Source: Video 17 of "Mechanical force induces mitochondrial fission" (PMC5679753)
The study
The authors ask how mitochondria in cultured cells respond to mechanical stimulation, for example by motile intracellular bacteria, and which proteins take part. MFF is a mitochondrial membrane adaptor that recruits the fission GTPase DRP1 from the cytosol.

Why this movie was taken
To follow MFF in live cells infected with Shigella flexneri, which moves through the cytoplasm by polymerizing actin. Human U2OS cells carry a DRP1-specific shRNA, so that DRP1 cannot influence where MFF goes. Red: mitochondrial matrix (mtBFP); the authors use a drop in this signal as a sign of constriction. Green: GFP-MFF. Blue: RFP-labelled bacteria and actin (RFP-Lifeact). Left panel: colour merge; right panel: one channel in inverted grey, which is not labelled (probably mtBFP or GFP-MFF). The first and last frames show different fields, so the file probably holds more than one clip. A clock is printed (00:00 in the first frame, 01:05 in the last, probably min:s). Arrowheads mark sites chosen by the authors. Scale not stated.

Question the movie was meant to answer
How are GFP-MFF and the matrix signal distributed along mitochondria over time, including where bacteria meet them?

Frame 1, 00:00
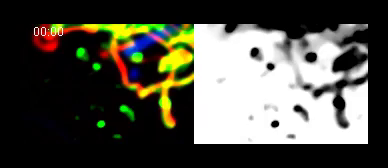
Mitochondria in this DRP1-depleted U2OS cell form a branched, tubular network, and the movie asks whether the fission adaptor MFF redistributes along it where *Shigella* pushes. MFF is anchored by its tail in the outer membrane. It normally recruits cytosolic DRP1, which assembles into rings that constrict and cut the tubule. With DRP1 knocked down, any MFF accumulation should largely reflect MFF's own response rather than feedback from DRP1. The bacteria supply the force by polymerizing host actin behind them.

At the start, MFF is already uneven. The grey panel matches GFP-MFF, because matrix-free spots are dark in it while a matrix-rich tubule is pale. That tubule borders the space holding the bacterial/actin signal and carries little MFF, yet where it bends into the neighbouring branch, MFF gathers in discrete patches. A side branch also bears a strong MFF focus partway along its length, while its matrix remains continuous on both sides, so nothing has visibly divided there.

The isolated MFF bodies without mtBFP are probably peroxisomes, which also carry MFF, although matrix-poor mitochondrial fragments are possible. One lies beside the bacterial/actin signal. A single frame cannot show whether contact with bacteria caused any of these patterns.

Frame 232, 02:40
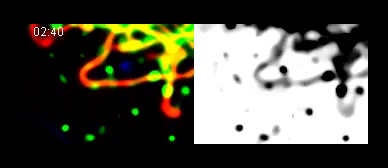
A motile *Shigella* pushes into this tubule from inside its bend and stretches it into a long hairpin, squeezing matrix out of the tip without cutting it. The bacterium and its actin tail press into the bend by about 00:30 and stretch the loop outward by 01:00. Matrix at the tip is already weak at 01:05 and falls to about a tenth of its earlier level by 01:15, whereas a small MFF focus appears there only at about 01:30 (arrowhead at 01:35). Narrowing therefore comes before MFF.

As the tail slides off, tip MFF is strongest at 01:40, matrix returns from 01:45, and the bend is continuous by 02:00 with MFF still detectable. By 02:40 the hairpin has shortened, with less MFF at its apex. This fits a force-induced constriction that MFF joins but that reverses, probably because too little DRP1 remains to complete scission. Mobile MFF bodies nearby mean a passing peroxisome could account for part of the tip signal.

The side branch keeps its MFF focus without visible bacterial contact, while its distal end loses MFF but retains matrix, so force is not the only influence on MFF distribution.

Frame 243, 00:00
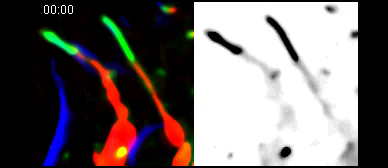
The clock has reset on a different field, so nothing here continues from the hairpin. In this second region, MFF is already sorted within single mitochondria. Two swollen, matrix-rich bodies with little MFF taper into thin extensions, and MFF fills the distal segment of each, ending abruptly where the matrix signal begins. Those ends hold little mtBFP, so they are probably narrow, constricted membrane with little matrix volume.

GFP-MFF itself may hold them in this state: in DRP1-depleted cells of the same study filmed without bacteria, strongly expressed GFP-MFF marks thin, matrix-free stretches with similarly sharp ends that last more than 20 minutes. Impaired scission without DRP1 could also let them persist. Freely diffusing MFF should spread down the tubule, so the sharp boundary suggests that it is retained by membrane shape or partner proteins, or held behind a barrier at the neck.

One neck lies against bacterial/actin signal, and some of that signal overlaps its MFF-rich end, so pushing or pulling by a bacterium could have drawn it out, but bacteria are not needed for such segments. The MFF spot over a swollen body may be a local patch or an overlying peroxisome.

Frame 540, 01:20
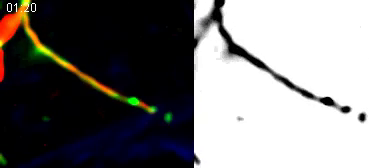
Where *Shigella* actin tails cross mitochondria, MFF gathers at narrowed sites, and most of these recover once the load passes. In the second field, a tail crosses one tubule by 00:15 and both by 00:30, sharply bending the other. By 01:00 MFF marks both crossings (arrowheads). The bent tubule is narrowed there rather than emptied of matrix, and it straightens with only a small MFF focus left. The other seems to change partner: an extension from the neighbouring swollen body reaches its crossing by 01:00, and by 01:20–01:35 the tubule appears joined to that body while the link to its own body dims and then gaps. Fusion followed by DRP1-independent separation is possible, but overlap cannot be excluded. MFF at this junction is diffuse by 01:35.

The clock then resets on a third field. A tail already kinks a thin tubule, with MFF at the crossing by 00:15 and matrix nearly gapped there through 00:35. By 01:20 the tubule is straight and largely continuous, so it was not cut.

MFF probably senses or is trapped by deformed membrane upstream of DRP1. Yet the sharply bounded distal MFF segments and a focus near the third tubule's tip persist without new contact. The MFF spot over the swollen body moves off independently, so it was a separate organelle, probably a peroxisome.

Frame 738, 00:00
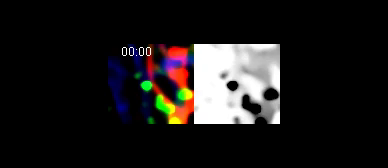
Where a *Shigella* actin tail lies across two mitochondria in a fourth field, MFF gathers at both crossings (arrowheads) by 00:25, and matrix there is weak. One neck was already dim at 00:00 as the tail arrived, so its constriction may have begun earlier. The foci stay through 00:40 while the tail holds its position. By 01:10 the tail has changed shape, and by 01:35 it has largely faded, probably through actin disassembly.

Both mitochondria then refill. In one, the matrix link is weakest at 00:40–00:55, as the isolated focus gives way to a curved MFF-bearing link, and is continuous again by 01:55. It was probably squeezed below detection rather than cut, although breakage and refusion cannot be excluded. In the other, matrix in the neck below the swollen body begins to return by 01:05 and is strong by 01:55, while MFF stays high until about 01:25 and then falls by nearly half. MFF therefore leaves more slowly than matrix returns. An MFF bead beside the first crossing persists throughout, so it does not report the contact.

The clock resets on a fifth field. There, strong MFF patches border or overlap matrix-rich mitochondria, while bacterial/actin signal overlaps a part with little MFF; contact effects cannot yet be judged.

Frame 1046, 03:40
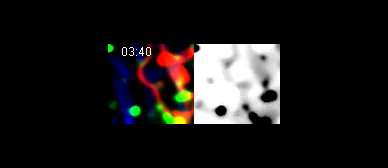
*Shigella* squeezes this mitochondrial tubule until its matrix signal gaps, MFF collects in the gap, and the tubule recovers once the bacterium leaves. The actin tail lies across the tubule from 00:45. Between 01:20 and 02:05 the bacterium drives sideways into it, pulling it into a sharp bend, and matrix at the tip falls from 01:30 to about a tenth of its starting level. The bright MFF bead sits over this gap at first, so MFF arrival cannot be timed. By 02:20 bead and tip have separated, and a small MFF focus bridges the matrix-free tip (arrowhead). Matrix rejoins at 02:40, after roughly a minute, and by 02:55 the bacterium has passed, with only weak MFF left at the kink. By 03:40 the bend has relaxed into a smooth, continuous curve, so this was probably a reversible constriction, as in the first hairpin.

The thick neighbour also narrows or gaps where the tail crosses at 01:20, with MFF alongside, and is broadly continuous again by 02:55.

The bead moves away independently, so it is probably a peroxisome. The large MFF patches at the tubule's base and on the thick mitochondrion persist throughout, although the basal one lengthens and breaks up, so they do not depend on this contact.

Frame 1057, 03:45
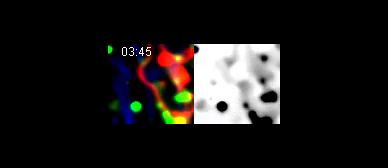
The mitochondrial tubule holds its recovered state over these five seconds. Its matrix signal still runs unbroken around the gentle remaining curve, and no MFF focus re-forms where the bacterium had pinched it. Weak, diffuse MFF remains along and beside this stretch, consistent with the adaptor having dispersed from the constriction, though this interval is too short to show that dispersal. Some faint bacterial/actin signal persists inside the curve without renewed deformation, so a nearby actin signal alone is evidently not enough to gather MFF here; probably the membrane has to be squeezed or bent.

The large MFF patches at the tubule's base and on the thick mitochondrion stay put, as expected for a stable pool independent of this contact. Two small foci on the thick mitochondrion shift slightly or vary in intensity, no more than small movements or focus changes could explain. The separate MFF bead drifts a little farther, again independently of the tubule, as a peroxisome might.

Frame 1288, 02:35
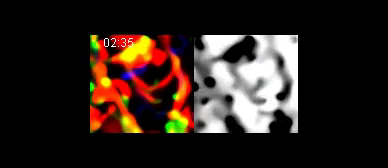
In a sixth field, with the clock reset, *Shigella* squeezes two neighbouring thin tubules at once, and both refill with matrix as the load eases. At 00:40 the bacterium and its actin tail cross them, and matrix nearly vanishes at both crossings (arrowheads). Matrix still shows where the tail overlaps the swollen body above, so the tail is not simply masking it. MFF spans both gaps as faint parallel bands at 00:40 and 01:00, so the outer membrane probably stays continuous while the matrix is displaced. Enrichment is weaker here than in the earlier foci.

By 01:30 matrix is returning under the lengthened tail; by 02:05 the tail is fading and both tubules are continuous through the old crossings, as they remain at 02:35 with diffuse MFF. Recovery before the tail clears suggests that squeezing, not mere overlap, matters.

The lower tubule seems to reach its neighbour at 01:30 but later ends freely with MFF at its tip, away from the crossing: detachment, retraction or focus change. Compact MFF beads shift independently, and the large patches persist.

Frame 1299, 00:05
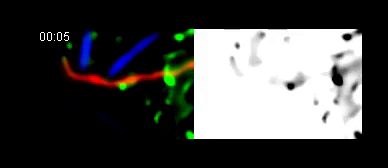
In a seventh field, with the clock reset, a long, thin mitochondrial tubule approached by *Shigella* still keeps an unbroken matrix, so no constriction deep enough to gap it is present yet. Two rod-like bacterial/actin signals point toward it. One ends almost against the tubule, which bows shallowly away there, as a push might produce, though a pre-existing curve would look the same.

MFF is already uneven. Most of the tubule carries little, but a diffuse patch lies just to one side of the near-contact, with a compact bead at its edge that could be a separate peroxisome. A stronger MFF body sits farther along, away from both rods, and weaker MFF marks the tapering free tip. This baseline means later MFF at the bend must be judged against an existing neighbouring pool.

Several MFF-bearing structures lack detectable matrix and may be matrix-poor mitochondria or peroxisomes; one frame cannot tell. A faint signal in the MFF channel fills the other rod's outline, so it probably comes from that rod or membrane clinging to it, rather than from a free organelle.

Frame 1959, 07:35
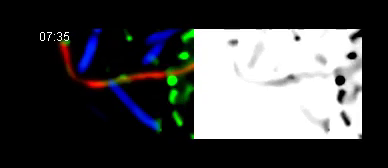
*Shigella* strains this tubule repeatedly; at the deepest moments its matrix nearly gaps, MFF gathers, and the tubule recovers. First the rod drives in end-on. By 01:35 the tubule is bent into a V whose tip is thin but matrix-continuous, and from 02:25 to 02:50 matrix at the tip is almost gone, with a modest MFF focus beside and then across it (arrowhead at 02:35). Bending thus precedes the visible gap, as expected if force squeezes the matrix aside. Matrix is back by 02:55, although the rod still touches.

The same rod slides across the tubule by about 03:30. At 04:15 matrix at the crossing falls below a tenth of its level elsewhere, and MFF there is about six times the tubule's typical level, the strongest response in this field (arrowhead at 04:10). Matrix partly returns by 04:30 and stays uneven under the rod. At 07:25 another dip carries a band of MFF (arrowhead); by 07:35 the rod is leaving and matrix is refilling, so no lasting cut occurred.

The compact bead left early, supporting a separate organelle, but other mobile MFF bodies pass close by and may add to the 04:15 signal. The second rod stays nearby without producing a gap or focus; the faint MFF-channel signal keeps its outline throughout, so it belongs to that rod.

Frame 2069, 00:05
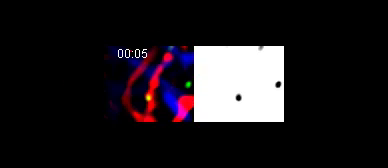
Once the pushing rod leaves, the seventh-field tubule keeps a continuous matrix and its MFF keeps redistributing. The rod pulls clear by 07:50 and has left the field by 08:20, while other bacteria remain nearby. Another bacterial/actin signal reaches the tubule at 08:05 and backs off without opening a gap or gathering MFF, again suggesting that contact needs enough force to constrict. MFF flares at the free tip at 08:20, and at 08:35 near the old crossing, where it joins a body beside the other bacteria, then fades by 08:50. These brief rises without squeezing probably reflect passing MFF-bearing organelles or membrane contacts, so MFF near a crossing alone is weak evidence for a force response.

The clock then resets on an eighth field. A compact MFF focus sits on a beaded mitochondrion whose matrix is still continuous there, close to but not under the actin signal crossing higher up. It could be a fission-adaptor patch or an overlying peroxisome. A bacterial/actin band also overlaps a swollen neighbouring mitochondrion, which shows no MFF focus.

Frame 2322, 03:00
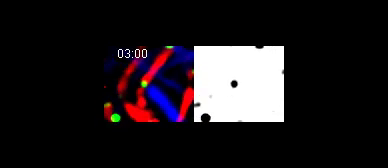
*Shigella* forces matrix out of the beaded mitochondrion, and MFF then gathers in the gap while the load lasts. The actin-rich signal advances alongside the tubule by 00:35, and by 00:50 it has separated two matrix-filled ends, with no MFF between them yet. A diffuse MFF patch appears at this crossing at 01:05, about 15 s after the gap, and is stronger at 01:20 (arrowhead). It stays there at 01:50 while the actin signal extends well beyond, so it belongs to the crossing rather than riding with the bacterium. By 02:20 the load is clearing and this patch has gone; a faint MFF thread spans part of the gap, probably leftover outer membrane.

The compact focus present beforehand borders the gap throughout and by 03:00 sits where the two ends nearly meet. It follows the tubule's displacement, so an attached patch or tethered organelle now seems likelier than chance overlap. The neck may be refilling or refusing, but full continuity is unproven.

The outer tubule also loses matrix at its crossing. Its upper part reappears, but a gap persists near its base with only faint MFF, so recovery is incomplete. Large matrix-free MFF bodies move independently.

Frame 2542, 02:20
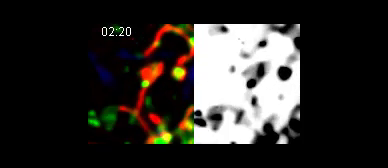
In a ninth field, with the clock reset, *Shigella* passes just below a swollen mitochondrion and squeezes the matrix out of its connecting tubule, which refills as the actin tail clears. The bacterium reaches the neck by 00:25, and the link stays matrix-poor while it drives past, through 00:45. MFF marks the crossing then (arrowhead), with fainter MFF along the adjoining arm.

Matrix begins to return by 00:50, with the tail still over the neck, and by about 01:15 the link has recovered most of its earlier signal. Refilling therefore takes about half a minute and keeps pace with the tail's departure. The connection then shifts and branches: MFF collects at a branch point at 01:50 without a bacterium there, and by 02:20 the link is thick, joins two lower arms, and that MFF has dispersed. Refilling of a narrowed tubule seems likelier than breakage and refusion, though the second arm could be a new connection.

The arrowheaded spot may not be new recruitment. A compact MFF focus sits at this neck before the bacterium arrives and after it leaves, and no second focus appears beside it at 00:45, so the spot may be that patch or tethered organelle, displaced with the neck. The swollen body carries diffuse MFF throughout, so constriction is not MFF's only location cue.

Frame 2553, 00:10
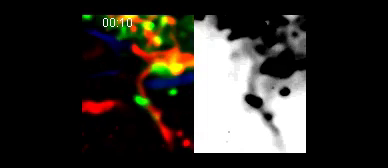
In a tenth field, with the clock reset, *Shigella* has not yet visibly deformed the thin tubule that leaves a large, MFF-rich mitochondrion. A broad bacterial/actin signal lies along that mitochondrion with its end close to the tubule's curve, but it barely advances in ten seconds. The matrix there stays continuous, slightly stronger by 00:10, and carries only weak MFF.

MFF is already concentrated farther down, away from the actin signal. An elongated patch along the tubule at 00:00 resolves by 00:10 into an oval body lying partly off the tubule and a smaller focus on it. The oval body is probably a separate organelle, such as a peroxisome, touching the tubule. The matrix is hard to follow beneath it, so a pre-existing constriction is possible.

MFF also lines the large mitochondrion's matrix-poor edge facing the bacterium, but without an earlier view contact cannot be credited. Elsewhere, an MFF bead leaves a side branch whose matrix-filled tip remains, so MFF-bearing bodies move without visible bacterial load.

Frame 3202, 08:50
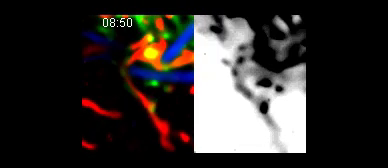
*Shigella* slowly pushes this thin tubule into a corner until its matrix thins, and only then does modest MFF enrichment appear at the apex. The blunt end of the bacterial/actin signal presses into the bend, which is sharp by 03:10, yet matrix stays continuous through 06:10. It weakens from about 06:40 and is lowest near 08:00, when a small MFF focus sits at the apex (arrowhead at 08:05). At 08:30 MFF forms a brighter arc along the dim bend, probably outer membrane bridging a squeezed tubule. By 08:50 only weak foci remain and matrix is starting to recover. Bending alone therefore seems insufficient, although passing MFF bodies, including one over the bacterial tip at 04:40, complicate attribution.

The oval MFF body has left by 01:40, exposing continuous matrix, so it was probably a separate organelle and did not mark a constriction. The focus farther down the tubule persists with variable shape, independently of this contact.

A second bacterial/actin rod arrives above and notches the large mitochondrion, which remains matrix-rich, suggesting that thick mitochondria accommodate such loads better.

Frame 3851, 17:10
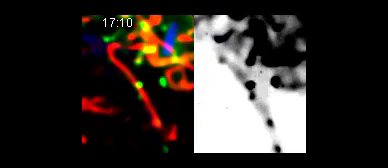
*Shigella* constricts this tubule again, more deeply and for longer, and the tubule refills as the bacterium leaves. The first episode eases by 09:30: matrix again runs around the bend with modest MFF (arrowhead), although the rod still presses there. Contact therefore does not hold a constriction by itself; the effective squeeze probably varies.

At 10:30 a compact MFF focus marks the apex (arrowhead) while matrix there is still continuous. Only from 11:10 to 12:15 is matrix at the apex almost absent, with small MFF foci across the gap. Here MFF comes before the visible gap, so it may respond to narrowing too slight to empty the matrix, or an MFF body may have arrived by chance. Matrix returns weakly around the advancing tip at 12:30–13:00, then is lost again from about 13:15 to 14:40, when MFF spreads along the leading end and the tubule stands apart from the large mitochondrion.

By 14:55, as the rod clears, matrix runs round a hook toward that mitochondrion, and by 17:10 little MFF remains on the hook. Refilling seems likelier than breakage and refusion, but is unproven.

The large mitochondrion stays matrix-rich under the second rod. Compact MFF beads keep shifting along the tubule's matrix-filled shaft without gaps.

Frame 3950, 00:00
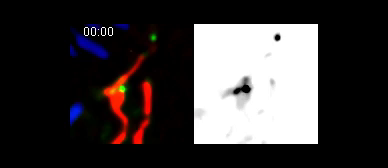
With the bacterium gone, the tenth-field tubule holds its recovery to 18:15: matrix fills the hook and shaft, and no MFF patch persists at the old apex, although its link to the large mitochondrion remains too patchy to prove continuity. A free MFF body reaches the shaft's bead by 17:30, lies over or against it at 18:00 and separates by 18:15, leaving the bead in place. No lasting matrix gap follows, so this was probably a passing contact, perhaps between peroxisomes, rather than MFF recruitment by force.

The clock then resets on an eleventh field, where no *Shigella* rod touches the mitochondria yet. MFF is already enriched where a swollen mitochondrion narrows into a thin tubule, as a diffuse pool with two compact foci, while matrix remains there. The neighbouring mitochondrion narrows midway with little MFF, so narrowing alone does not always gather MFF. A separate MFF bead lies beyond the thin tubule's fading tip, probably another organelle or a matrix-poor extension.

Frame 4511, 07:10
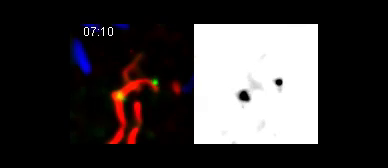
*Shigella* drags the thin tubule into a hairpin, and MFF gathers at its matrix-poor apex until the load clears; a small mitochondrial piece then separates from the outer end. By 01:05 the apex carries an MFF focus (arrowhead); at 02:05 this is much stronger. By 03:20 the actin tail extends past, and MFF remains as a band across it rather than travelling onward, so it probably marks outer membrane squeezed under the tail. The neighbouring mitochondrion bends into the same crossing and may contribute some of this MFF.

At 03:35 a matrix-filled bulb still ends the upper tubule. As the tail withdraws, its link thins, and from about 04:05 to 04:20 it comes away, staying apart through 07:10. This suggests separation with little DRP1, although residual DRP1, an invisible membrane bridge or an overlapping separate mitochondrion is possible. The rest recovers: by 04:35 the upper tubule meets the swollen body's arm, and the band has shrunk to a focus on a short spur, lost by 07:10. The upper tubule stays dim but joined, favouring refilling, though refusion is possible. The neighbour retracts, shorter than before.

The neck's diffuse MFF fades early, perhaps redistributing, while its two compact foci stay attached. The outer bead stays put when the tubule is swept aside, confirming that it is separate.

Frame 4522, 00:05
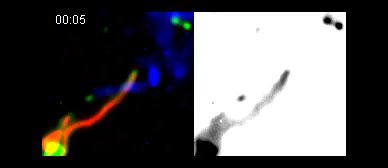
In a twelfth field, with the clock reset, a *Shigella* actin tail already lies across a long, thin tubule near its free tip, but the tubule has not visibly bent or lost its matrix there. The rod just beyond the tip is probably the bacterium that laid down this tail, although their link is faint. If so, it passed before the clip began or slid over without squeezing hard.

MFF rises gradually along the outer part of the tubule and is strongest between the crossing and the tip, where matrix dims. This is a broad gradient rather than a focus at the crossing, so it may simply be the distal enrichment seen at other free tips. An earlier push cannot be excluded.

The swollen base holds by far the most MFF, with a weaker pool running into its neck and side stub, while the proximal shaft has little. Later enrichment at the crossing must be judged against this gradient. The matrix-free MFF bodies are probably peroxisomes.

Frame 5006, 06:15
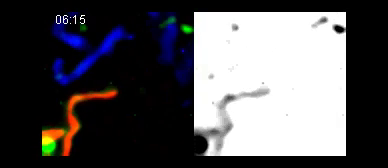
*Shigella* squeezes the twelfth-field tubule until its matrix gaps, MFF concentrates in the gap, and the matrix refills once the load leaves. A hooked actin tail reaches the outer tubule by 01:10. By 01:50 MFF forms a focus at the crossing (arrowhead), where matrix is faint, while matrix still fills the tip beyond. The focus strengthens by 02:50 as the tail bends the tubule. By 04:00 it sits beside the crossing, with an MFF-bearing, matrix-poor arm leading to a second bend pressed by the bacterial/actin signal. Faint actin-shaped signal in the MFF channel suggests slight bleed-through, too weak to explain this focus.

By 05:05 the tail has pulled away, matrix is continuous and the strong focus is gone. At 06:15 the tubule remains kinked, with diffuse, slightly uneven MFF, so persistent bending alone does not hold MFF; release from squeezing probably lets it disperse. The initial distal gradient was not a stable tip pool: it fades as the crossing focus grows, perhaps supplying it.

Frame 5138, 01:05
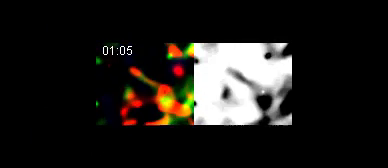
In a thirteenth field, with the clock reset, *Shigella* stretches a thin tubule into an arch, and the tubule appears to part, but away from the bacterial crossing. At 00:10 the bacterial/actin rod presses under the arch, where matrix remains and MFF is weak; the arch's end and the MFF-bearing tip of the outer mitochondrion are separated by a matrix gap. By 00:20 the rod crosses the apex, an MFF focus marks the narrowed crossing (arrowhead), and matrix now spans the outer arm. At 00:30 the arch and outer arm form one outline, with a band of MFF over the arch and stronger MFF on the arm.

At 00:35 a pinch appears on that arm, and as the tail fades at 00:45 the arch opens: a short tubule with a matrix-filled tip points away from the swollen body, and a rounded, MFF-rich piece that still holds matrix sits at the end of the retracted outer mitochondrion. At 01:05 they remain apart.

Tension probably opened this weak link with little DRP1, but the two parts may have been separate mitochondria that only touched, given the gap at 00:10. The crossing itself stays joined, so squeezing and MFF there did not cut it. MFF still lines the short tubule's stalk, whose matrix remains thin.

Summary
*Shigella* builds actin tails from host actin and drives into mitochondria. In these DRP1-depleted cells, pushed or dragged tubules lose matrix where they are squeezed, and MFF, an outer-membrane adaptor, usually gathers in the gap. Across thirteen clips, each with its own clock, this recurs: a hairpin in the first field (matrix gap 01:15, MFF focus 01:30), a sharp bend in the fifth (gap from 01:30), repeated strain in the seventh (02:35, 04:15 and 07:25) and repeated gaps in the tenth (08:00, 11:10–12:15 and 13:15–14:40). When the load eases, matrix usually refills within about half a minute to a minute and MFF disperses, sometimes more slowly, as in the fourth field. Most constrictions therefore appear reversible, probably because too little DRP1 remains to complete scission, though breakage and refusion is sometimes possible. Possible separations occur in the second field, in the eleventh, where a small piece comes away at 04:05–04:20, and in the thirteenth by 00:45, beside rather than at the crossing. MFF also occupies swollen mitochondria, tubule tips and separate bodies, probably peroxisomes, without visible contact.

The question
Partly answered. MFF is uneven along mitochondria even without bacteria, but where *Shigella* squeezes a tubule, matrix drops and MFF usually rises locally, then falls as matrix returns. The clearest frames are the first field at 01:05–02:00, the seventh at 04:10–04:30, the eighth at 00:50–02:05, the eleventh at 01:05–07:10 and the twelfth at 01:50–05:05. Matrix loss comes first in the first and eighth fields, by about 15–25 s, but in the tenth MFF marks the apex at 10:30, before the gap at 11:10. Because DRP1 is depleted, its feedback is unlikely to place MFF there, although knockdown may be incomplete. The sites were chosen by the authors, enrichment was weak in the sixth field, the ninth-field spot may be a pre-existing focus, and mobile MFF bodies confuse others. Another movie of the study, without bacteria, shows lasting matrix-free, MFF-rich stretches, so contact is not required. In other cells the inner compartment can constrict independently of the outer membrane, more often and for longer when DRP1 is inhibited [PMC5472732], so a matrix gap need not mean a pinched outer membrane. Frequency and causation remain unproven, and separation is only suggested.

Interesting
1. Contact or bending often leaves matrix continuous without new MFF: in the tenth field, a sharp bend at 03:10 keeps its matrix through 06:10. MFF may respond to narrowing rather than touch or curvature. Moderate confidence; squeeze tubules by known amounts with a micropipette or AFM tip, using an outer-membrane marker to measure diameter and correct MFF for membrane area.

2. MFF fills the ends of two tubules in the second field and stops abruptly where matrix begins (00:00). High GFP-MFF may itself stabilise narrow membrane, or a diffusion barrier, membrane shape or partner proteins could retain it. The pattern is clear, the cause uncertain; vary GFP-MFF level, photobleach MFF across the boundary, compare another tail-anchored protein, and examine the neck by correlative electron microscopy.

3. Compact MFF bodies sometimes touch or follow mitochondria, as in the tenth field (17:30–18:15) and eighth field (by 03:00). MFF is targeted to both mitochondria and peroxisomes [PMC9377713], so some may be peroxisomes making transient or tethered contacts. Identity is probable, function speculative; add a peroxisomal marker, repeat in PEX3- or PEX19-deficient cells, and compare contact times with chance overlap.

